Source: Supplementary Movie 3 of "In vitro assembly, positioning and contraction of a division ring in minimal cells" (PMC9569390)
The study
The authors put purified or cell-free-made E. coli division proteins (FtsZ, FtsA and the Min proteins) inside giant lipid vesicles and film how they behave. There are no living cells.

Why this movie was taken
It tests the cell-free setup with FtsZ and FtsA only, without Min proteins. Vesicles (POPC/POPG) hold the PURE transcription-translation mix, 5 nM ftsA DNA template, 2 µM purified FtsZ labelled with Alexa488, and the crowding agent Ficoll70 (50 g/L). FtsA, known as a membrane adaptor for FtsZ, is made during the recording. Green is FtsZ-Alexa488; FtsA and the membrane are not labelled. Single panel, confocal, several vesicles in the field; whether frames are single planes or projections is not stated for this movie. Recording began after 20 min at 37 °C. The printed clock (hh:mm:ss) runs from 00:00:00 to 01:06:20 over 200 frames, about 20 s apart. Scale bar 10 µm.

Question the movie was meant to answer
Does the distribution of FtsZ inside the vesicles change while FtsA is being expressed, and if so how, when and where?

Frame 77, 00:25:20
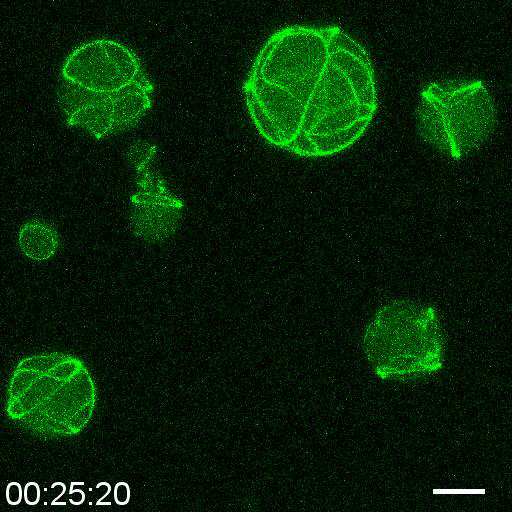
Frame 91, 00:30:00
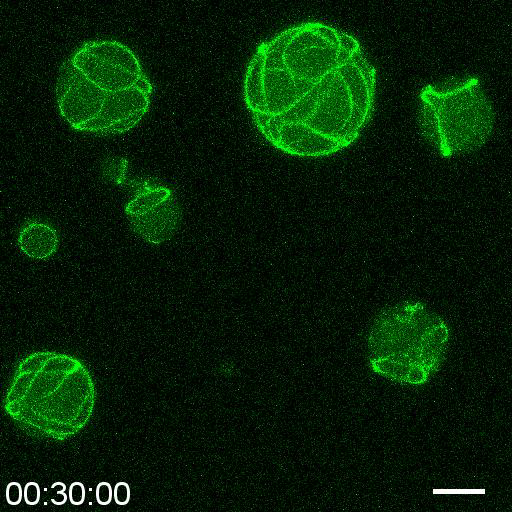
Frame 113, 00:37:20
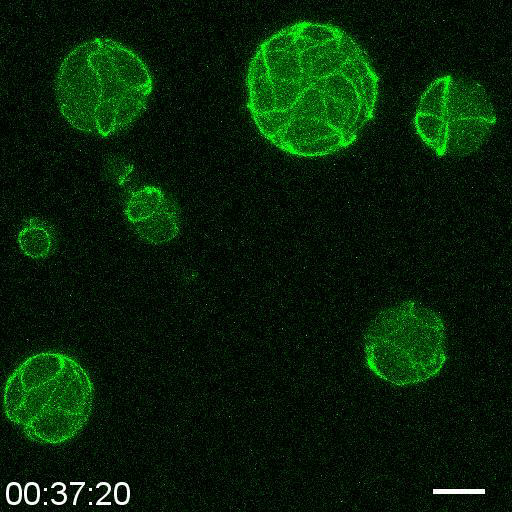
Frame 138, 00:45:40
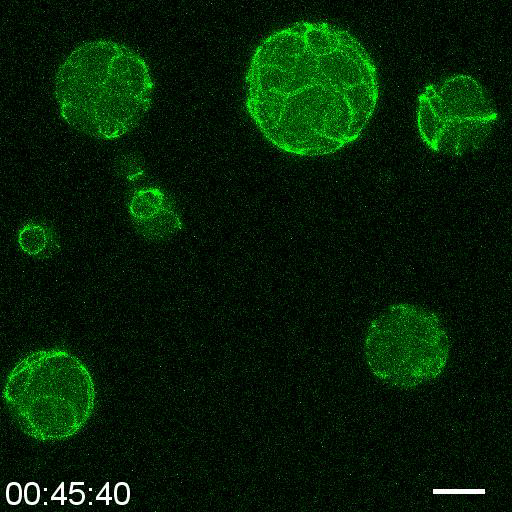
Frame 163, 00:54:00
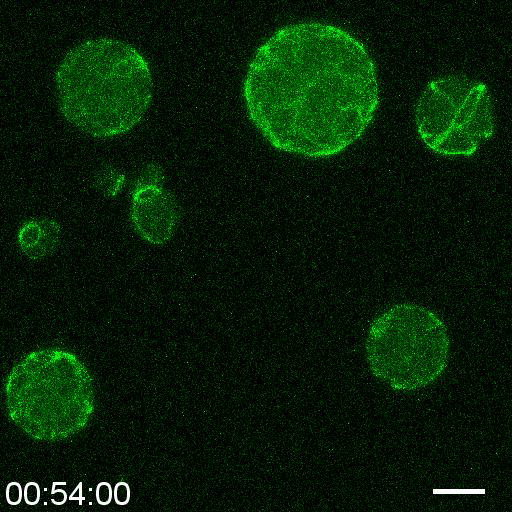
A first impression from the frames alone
Closed FtsZ rings narrow steadily over about 25 min in small vesicles, without Min or other divisome proteins. Seen: by the notes' measurements the clustered ring's long axis falls from about 9.0 to 4.8 µm and the small left ring from about 6.7 to 4.3 µm, while lumen becomes visible outside each ring. Tilt shortens only the short axis of a ring seen whole, so the narrowing is real. Inference: the ring may constrict a neck, slide off the equator toward a pole or junction, or tighten as its filaments become more curved. Only a shallow shoulder is seen beside the clustered ring, so membrane constriction is not shown.

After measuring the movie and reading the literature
Shrinking FtsZ ring slides sideways in unpinched vesicle
In one film of small artificial vesicles holding the bacterial division proteins FtsZ and FtsA, two closed FtsZ rings steadily became smaller, and in the one that could be tested the vesicle stayed nearly round while the ring moved to one side, so that shrinkage does not look like division-like pinching.

What cannot be shown comes first: the membrane is unlabelled, only projections exist, and the narrowing did not repeat in the one comparable movie (0 of 2 rings measured in Movie 6).

As FtsA is made, FtsZ leaves the lumen and forms bundles on the membrane; in small vesicles some close into rings. The first reader saw two rings narrow, and 2 of 2 do. Fresh fits give 6.5 to 4.3 µm for the left ring and 8.3 to 4.6 µm for the cluster ring between frames 91 and 163. Both axes fall and the images are projected stacks, so tilt and focus are poor explanations.

What this means could be tested in one vesicle. In the left one the outline radius is steady near 4.2 µm while the ring's centre moves 2.4 µm to one side; one ring edge stays at the wall as the other crosses the middle. A ring constricting at the equator would stay centred, missing the data by 1.1 µm. A circle of latitude shrinking on a sphere fits to 0.26 µm, but only with a radius of 3.5 µm at the edge of the range tried; with the outline's own radius the error is about 0.75 µm. The outline is also less round in frames 144-168. Sliding is therefore well supported in kind and weakly in number.

The cluster vesicle is unresolved. Its ring already caps the junction at frame 91. The width at the ring falls from about 10.8 to 7.5 µm, with shallow local minima late. That may be a neck, or just the junction of two vesicles.

The left ring brightens per unit length, then loses signal as a second loop appears; the cluster ring loses about 40% of its signal without brightening (not bleach-corrected). Active tension is not shown. A rise of FtsA against fixed FtsZ, which the authors say makes filaments more flexible and branched, is a possible cause but untested.

The paper shows this field in Fig. 3b and Supplementary Fig. 5c as mesh, and I found no mention of ring diameter or sliding. In review the authors reported no clear rings without Min, for FtsZ-mts. The nearest precedent I opened is an actomyosin ring in a vesicle that slips to one side as it contracts; FtsA-FtsZ necks without Min are also known. What remains new is an FtsZ case of known ring slipping, tested in one vesicle of one movie.

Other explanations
1) Membrane constriction at the ring. Left vesicle about 10%: no neck seen, but see the less round outline in frames 144-168. Cluster vesicle about 35%: width at the ring plane fell from about 10.8 to 7.5 µm (frames 91 to 163), and shallow local width minima lie at or near the ring in frames 154 (8.9 between 10.1 and 10.7), 157 (7.4) and 163 (7.5 between 8.4 and 10). This counts for narrowing there. It is not decisive, because a junction with a smaller vesicle gives a waist by itself, the threshold varies by frame, and the width stays well above the ring's 4.2 µm.
2) Filament loss or transfer rather than active contraction, about 45%, compatible with sliding. For: total ring signal falls about 20-40% and a second loop appears. Against: left-ring line intensity rises about 1.4x, suggesting compaction; the cluster ring shows no such rise.
3) Tilt or tumbling, rejected: both axes fall.
4) Focus drift through a membrane cap, about 3%.
5) Ring detached and floating in the lumen, about 10%: its far edge stays at the wall, but z position is unseen.

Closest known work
Nearest, PMC8050101 (opened, passages): a membrane-anchored actomyosin ring in a vesicle constricts, slides along the membrane and collapses on one side; it cites the same in wall-less fission yeast. Same geometry and outcome; differs in being myosin-driven and in visibly deforming the membrane. What is left as new: an FtsZ-FtsA ring doing this, without a motor or Min, in one tested vesicle.
PMC7527988 (opened): cell-free FtsA plus FtsZ in liposomes without Min makes constricted necks, buds and protein rings moving along tubes; no micron-scale ring slipping off an equator in the passages read.
PMC7756778 (opened, passages): FtsZ filaments reorganise into small rings in cone protrusions when tension drops; other scale and trigger.
PMC8175707, PMC5979038, PMC10940629 (abstracts in search results only): FtsZ torsion on tubes, FtsZ rings on flat membranes, motor-free contraction of DNA nanotube rings.
PMC9569390: source paper, opened.

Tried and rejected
Sliding model in the cluster vesicle: circle fit unstable (R 4.7-5.7 µm; second arc and neighbours interfere), so untested. Length of the tiny third cluster ring: segmentation jumped between fragments, discarded. Upper-left loop: early fits missed it, kept only as weak support. Neck test in the cluster: shallow width minima found late, ambiguous, reported under rivals. First crop of the left vesicle missed it, redone. Searches surfaced no FtsZ ring slipping off a vesicle equator, but cover titles and abstracts of open papers only; the Osawa-Erickson liposome papers did not come up and were not read.

